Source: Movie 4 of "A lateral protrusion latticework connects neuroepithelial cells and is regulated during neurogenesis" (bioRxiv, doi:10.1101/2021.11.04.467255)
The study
The authors electroporate the neural tube of chick embryos at stage HH10-12 so that only a mosaic of cells is labelled, then live image explants of the spinal cord (interlimb region, about HH17-18) to describe the protrusions made by the apical endfeet of neuroepithelial cells.

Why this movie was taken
It is part of the basic description of protrusions at the apical-most, lumen-facing surface, here long thin ones. No drug or mutant protein is used. Explants are viewed enface, from the apical side. Three panels show the same field: left, green, pm-eGFP (plasma membrane); middle, magenta, F-tractin-mKate2 (actin cytoskeleton); right, merge. The colour assignment is inferred from the fluorophores. Frames are maximum intensity projections of deconvolved stacks. The legend says one image every 7 s; the printed clock runs from 00:00 to 09:42 (read as min:s), which over 76 frames is nearer 7.8 s. No scale bar is visible.

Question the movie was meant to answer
How do long thin protrusions at the apical surface behave over several minutes, and how are the membrane and actin labels distributed in them over time?

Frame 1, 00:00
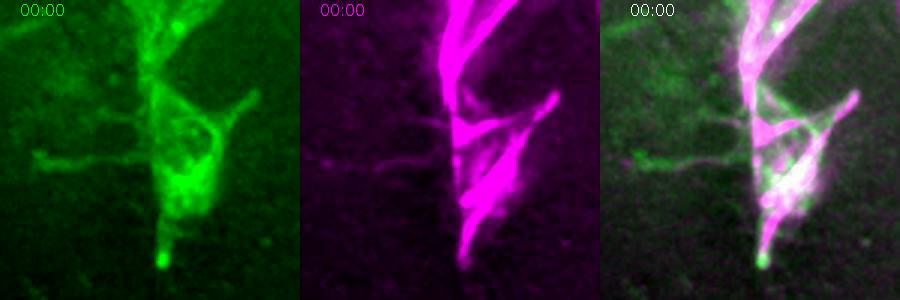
Neuroepithelial cells of the spinal cord span the wall of the neural tube, and each ends at the lumen in a small apical endfoot. Adherens junctions backed by an actomyosin belt hold neighbouring endfeet together, so in other work this face is usually treated as a tight, contractile mosaic. Here the question is whether endfeet also send protrusions from the lumen-facing surface, and what long thin ones are built from. Because labelling is mosaic, a labelled protrusion stands out against unlabelled neighbours.

At the start, one angular endfoot abuts other labelled cell outlines. F-tractin is concentrated along its edges and in a thick oblique band, probably junctional or cortical actin, although the saturated signal hides differences within these bundles. From one side, the cell already extends a long thin protrusion across the dark area beside it. pm-eGFP traces it to a slightly swollen tip, whereas F-tractin is faint and patchy along it, suggesting a slender actin core with far less filament than the cortex. A shorter, fainter process lies beside it. Two stouter extensions leave the corners and carry strong F-tractin, one with a membrane-rich tip; these could be protrusions or actin along cell borders. A single projected frame cannot show which are growing, retracting or stable, nor whether the thin ones lie on the neighbours or rise free into the lumen.

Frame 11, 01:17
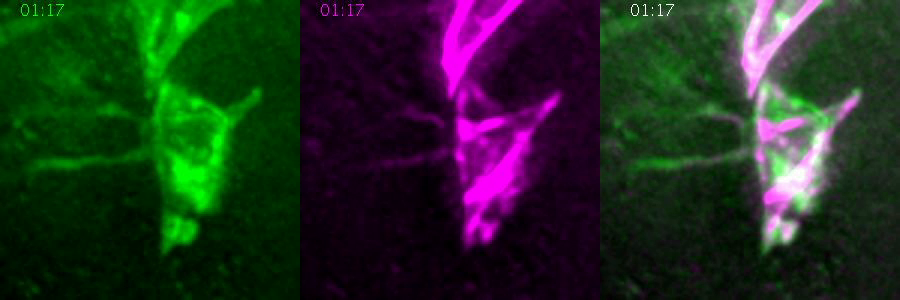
The endfoot is remodelling its protrusions at different rates, within tens of seconds. The fastest is the stout lower extension: by 00:15 it puts out a side branch, which rounds into a knob by about 00:54, while the original membrane-rich tip draws back slightly and loses its bright spot. By 01:17 it is a short, broad, lobed process with F-tractin in its lobes. This favours a true protrusion over a static cell border, probably with branched actin assembly widening it as the old tip retracts.

The long thin protrusion persists at nearly the same length, but its tip swelling fades and its shaft straightens. F-tractin now runs more continuously along its base and fades distally, supporting a slender actin core, perhaps fed or stabilised from the cortex. The shorter neighbour reaches farther and gains a clearer, curved F-tractin line, consistent with growth, though reorientation into view could contribute. pm-eGFP also widens briefly between the two bases around 00:23, then draws back, so the thin protrusions share a small, changeable membrane web at their root. The opposite corner extension and main oblique actin band barely change, so the cell's overall framework holds.

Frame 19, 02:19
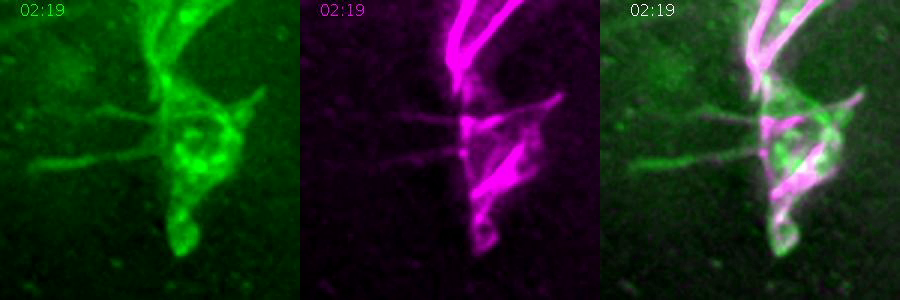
The endfoot is reorganising its apical membrane and cortex while the long thin protrusion holds steady. The lower process merges its lobes by about 01:40, then rounds into a bulb on a narrow neck. By 02:19 F-tractin and pm-eGFP outline the bulb around a dimmer centre, which fits a cortex-lined swelling or a curled membrane fold better than a filled actin bundle.

Within the endfoot, the dense pm-eGFP patch opens into bright clumps around a darker centre by 02:11. These may be folds around a cup, microvilli or clustered vesicles; the projection cannot separate them. The oblique F-tractin band shortens away from the upper corner, suggesting local disassembly or sliding of that bundle, yet the corner extension persists.

The long protrusion's tip stays in place while the cell edge shifts slightly away from it, so the shaft is about 6% longer than at 00:00. pm-eGFP is strongest distally and F-tractin faint and mainly proximal, so its outer part needs little detectable actin to persist. Its shorter neighbour straightens its curved F-tractin base by 01:40, perhaps under tension, with little clear net growth.

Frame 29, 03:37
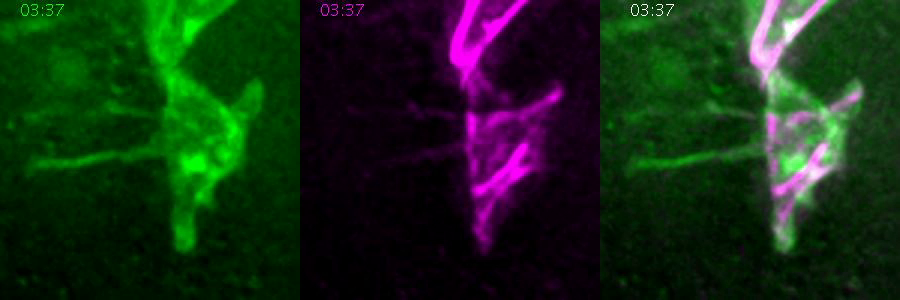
The endfoot keeps reshaping its broad processes while its long thin protrusion persists. The lower bulb loses its rounded, hollow outline by about 02:42, passes through an irregular, footed shape and becomes a blunt finger by 03:37, with F-tractin strands converging into it and little net change in reach. This favours a flexible membrane fold or sheet that narrowed, probably as its actin rearranged, over a stable swelling. The opposite corner extension, previously slender, broadens in pm-eGFP from about 03:14 around a persistent F-tractin line, so it too behaves like a protrusion rather than a fixed cell border.

Inside the endfoot, the thick oblique band resolves into two thinner strands. They may have been there all along, because F-tractin fades across the whole field and lifts the saturation that hid them; bundle separation is the alternative. The membrane ring loses its clear centre, consistent with a transient cup or fold.

The long protrusion's tip stays put as the cell edge edges away, leaving the shaft about 10% longer than at the start, and F-tractin remains faint and mostly proximal. Its neighbour's F-tractin becomes weaker and broken, although pm-eGFP faintly traces a farther reach; growth and movement into view remain indistinguishable.

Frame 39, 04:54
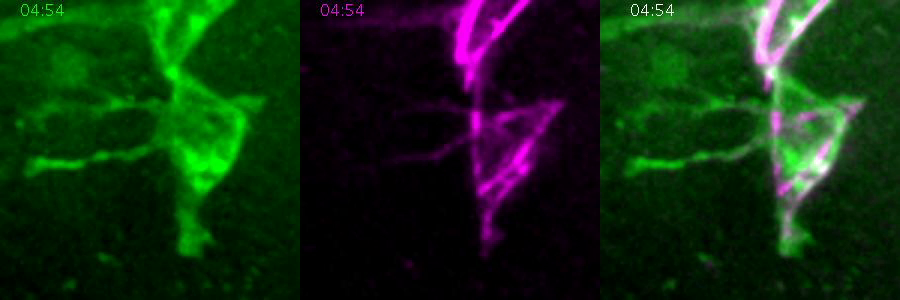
The endfoot is rebuilding a continuous cortical edge on the side opposite its long protrusions. The oblique F-tractin band, which had stopped short of the upper corner, becomes linked to it by a fainter strand by about 04:16. By 04:31 the F-tractin outline is nearly a closed triangle, and it stays so to 04:54. The earlier loss of this band was therefore reversible; new assembly, bundle sliding or movement into the focal volume could each restore it. The broad corner extension narrows to a point while its tip hardly moves, as though cortex were pulled taut toward an anchored vertex, so a junctional corner is again plausible there. The lower process thins to a spike by 04:16, then flares into a small lobed foot by 04:54.

The long protrusion starts to redistribute its membrane. At 04:23 the middle of the shaft thins and isolates a pm-eGFP bead about halfway to the cell, which lingers there to 04:54; it is probably membrane gathered into a swelling or fold. F-tractin becomes clearer in the proximal half and runs to the cell edge as the base bends. The tip stays put while the edge shifts away, so the shaft is now about 15% longer than at 00:00. pm-eGFP in both thin protrusions brightens in a single step at 03:45, as does an unrelated outline, so a change of focus rather than recruitment probably reveals more of the neighbour.

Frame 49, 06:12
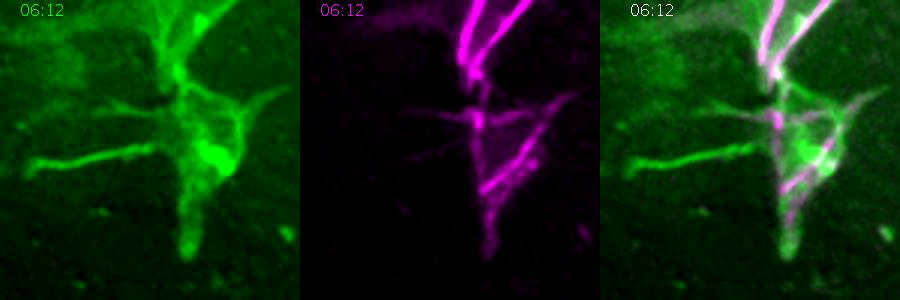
The long thin protrusion is carrying membrane back toward the cell while most of its detectable actin disappears. The mid-shaft pm-eGFP bead crosses about a fifth of the shaft between 04:54 and 05:10, slows in the proximal part, and nears the base by 06:12. Behind it, bright distal pm-eGFP extends toward the cell from about 05:25 and refills the thinned stretch, while the tip stays in place. Elsewhere, surface cargo is moved along filopodia to the cell body by actin retrograde flow (PMC2518865); the same could act here, but F-tractin does not show it directly.

Proximal F-tractin drops after 05:10 to roughly a fifth of its 05:02 level by 05:49, far more than the general fading of the label, and partly returns by 06:12. The core therefore probably thins and rebuilds, though focus may contribute; in other cells long extensions do not last without internal actin (PMC2682576), so residual filaments are likely. The neighbour keeps its fork and a faint outer segment in pm-eGFP, while F-tractin strengthens at its base, suggesting actin assembly there without clear retraction.

The corner extension sends a finer tip outward by 06:12, with F-tractin partway along, which weakens the anchored-vertex reading. The lower process rounds into a bulb at 05:10, then smooths into a finger by 05:33. Inside the endfoot, pm-eGFP clumps coalesce beside the oblique F-tractin band.

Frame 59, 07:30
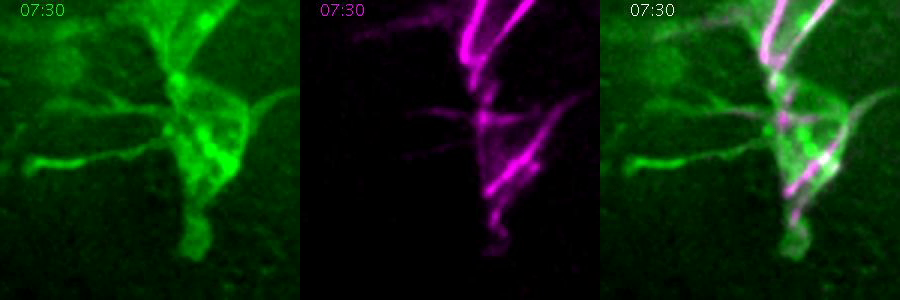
The endfoot spreads a small membrane web between its two thin protrusions and then withdraws it. From about 06:20 pm-eGFP fills the angle between their bases, reaches farthest around 06:36 to 06:59, nearly a quarter of the long shaft's length, and is back at the cell edge by 07:30. F-tractin shows no matching sheet, so the web is membrane-rich with sparse actin at most.

Membrane keeps moving toward the cell along the long protrusion while its tip stays put. The first bead reaches the base by 06:20. A second separates from the proximal end of the bright shaft at 06:28, moves to the web's margin, and arrives at the cell edge between 07:14 and 07:30 as the shaft behind it thins and turns wavy. Two successive arrivals fit repeated retrograde transport, with the withdrawing web perhaps helping to pull the second one in. F-tractin returns only as a faint proximal line, then weakens.

The neighbour's faint outer segment becomes continuous with its fork in pm-eGFP, with F-tractin mainly at its base. Cortical F-tractin strengthens in the oblique band around 07:14 while the edge facing the thin protrusions dims, consistent with uneven actin turnover. The lower finger again swells, flattens into a foot, then rounds on a narrow neck, with F-tractin hooking into it. The corner extension reaches slightly farther, supporting a true protrusion.

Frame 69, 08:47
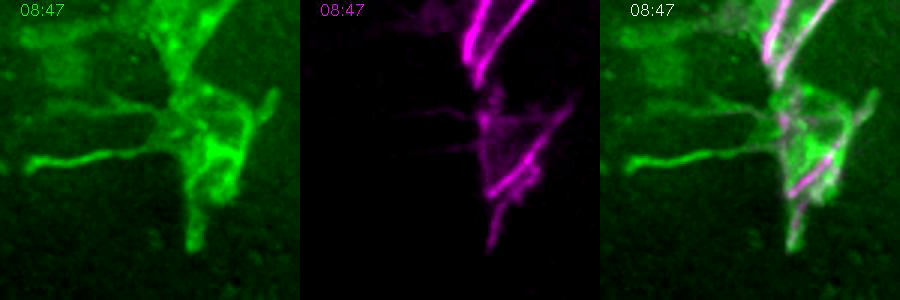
The endfoot is now pushing a broad membrane lobe past its own cortical edge. pm-eGFP gathers into beads beside the oblique F-tractin band by 07:45, then swells outward beyond it by 08:08 and persists as a rounded lobe. The band stays straight while a weaker F-tractin haze fills the lobe. This suggests a sheet built on sparse, probably branched actin that overlies an intact junctional bundle; a bleb acquiring cortex is the alternative. Another recording from this study shows similar F-tractin-poor flaps spreading past actin-lined endfoot edges, which favours the sheet.

On the opposite side, the web between the bases of the two thin protrusions stays withdrawn until about 08:32, then spreads again by 08:47, so it is a recurrent structure at a shared root. The long protrusion straightens near its base but keeps a small swelling on its proximal shaft. From about 08:01 bright distal pm-eGFP again extends toward the cell, refilling the thinned stretch while the tip holds still, with only a short, faint F-tractin line near the base.

The corner extension forks around 08:32, then is left short and blunt, consistent with its fine tip retracting. The lower bulb narrows, flares sideways at 08:24 and becomes an F-tractin-lined finger again.

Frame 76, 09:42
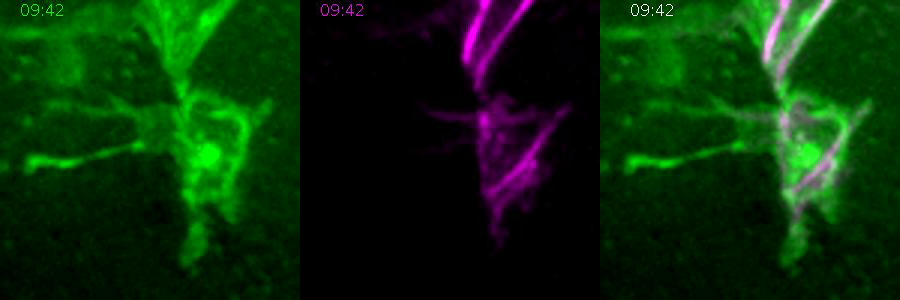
The endfoot widens the web between its two thin protrusions into a sheet while a further packet of membrane travels down the long shaft toward it. From 09:03 pm-eGFP fills the space between the shafts' bases and persists there, with F-tractin mainly as thin lines along the shafts. The sheet is probably membrane spanning two actin-supported ribs, with actin too sparse to detect between them. At 09:03 a pm-eGFP bead separates about halfway along the long shaft, then moves steadily toward the cell, crossing about a quarter of the shaft in 40 s to meet the sheet's margin at 09:42. The shaft thins behind it and the tip does not move, so membrane slides back along a standing protrusion. F-tractin brightens in the neighbour's proximal half by 09:42 but stays faint in the long protrusion.

Inside the endfoot, bright folds condense by 09:26 into a compact pm-eGFP body without matching F-tractin, perhaps clustered vesicles or collapsed folds. The broad lobe stretches into a blunt flap past the oblique F-tractin band, which dims no more than labelled neighbours do. The lower finger swells and reaches slightly farther by 09:42 while its F-tractin becomes hard to detect, so membrane shape and actin content are again loosely coupled.

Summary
Endfeet of neuroepithelial cells meet at actin-rich borders facing the lumen; this mosaic-labelled one also extends thin membrane protrusions from its apical side. At 00:00 it already has a long thin protrusion, which persists to 09:42. Its tip stays almost still while the endfoot edge, together with its labelled neighbour's border, shifts away, so the shaft lengthens by about a fifth, mostly by 04:54. Along this standing shaft, pm-eGFP beads move toward the cell three times: leaving mid-shaft at 04:54 and arriving by 06:20, from 06:28 to about 07:30, and from 09:03 to 09:42. A thinner neighbour shares its root, where a membrane web spreads briefly at 00:23, again around 06:36 to 06:59, and most broadly from 08:47.

The other processes change shape faster. The lower one is lobed at 01:17, a hollow bulb at 02:19, a small foot at 04:54, a necked bulb at 07:30 and a finger at 09:42. The corner extension reaches farthest from about 07:00 to 08:30, then shortens. Cortical F-tractin forms a nearly closed triangle by 04:31, then becomes uneven. A broad lobe spreads past the oblique band by 08:08. Stable and rapidly remodelled protrusions thus coexist on one endfoot.

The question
The movie answers largely. The long thin protrusion lasts the full 9 min 42 s, bending and straightening without collapse, while membrane within it moves retrogradely: packets separate from the bright distal stretch, travel to the base, and the thinned shaft is refilled from its distal side. F-tractin is weaker and mainly proximal: patchy at 00:00, clearest around 04:54, lowest near 05:49 even relative to the rest of the endfoot, and faint thereafter. The neighbour carries F-tractin mostly in its proximal half.

The movie does not show this protrusion's birth or full retraction. F-tractin fades to well under half even in the labelled neighbour, whereas pm-eGFP hardly does, so bleaching limits late claims that actin is absent; a focus step at 03:45 limits comparison of pm-eGFP brightness across it. Without a scale bar there are no absolute rates. It is one cell.

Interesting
First, beads move only from shaft toward cell while the tip stands still. In other cells, actin retrograde flow carries surface cargo along filopodia (PMC2518865). Confidence in the movement is high, in its cause low, because F-tractin does not report flow. Actin speckles imaged with the membrane, with and without blebbistatin, would test it.

Second, the tip holds position as the endfoot edge recedes, so it may adhere to a surface and the shaft be drawn out; growth in the lumen matching the shift, or drift at different depths, could mimic this. Confidence is low to moderate. Labelling neighbours in another colour and cutting the shaft by laser would test for contact and tension.

Third, the recurrent web suggests that thin protrusions can act as ribs for a sheet. The web is clear, but its mechanism is uncertain. Arp2/3 reporters, with acute Arp2/3 inhibition, would show whether branched actin fills it.

Fourth, pm-eGFP passes from a ring (02:11) through clumps to a compact central body (09:26) without matching F-tractin, possibly vesicles, though folds or microvilli would look similar in projection. Confidence is low; Rab11 or clathrin reporters and unprojected stacks would separate these.

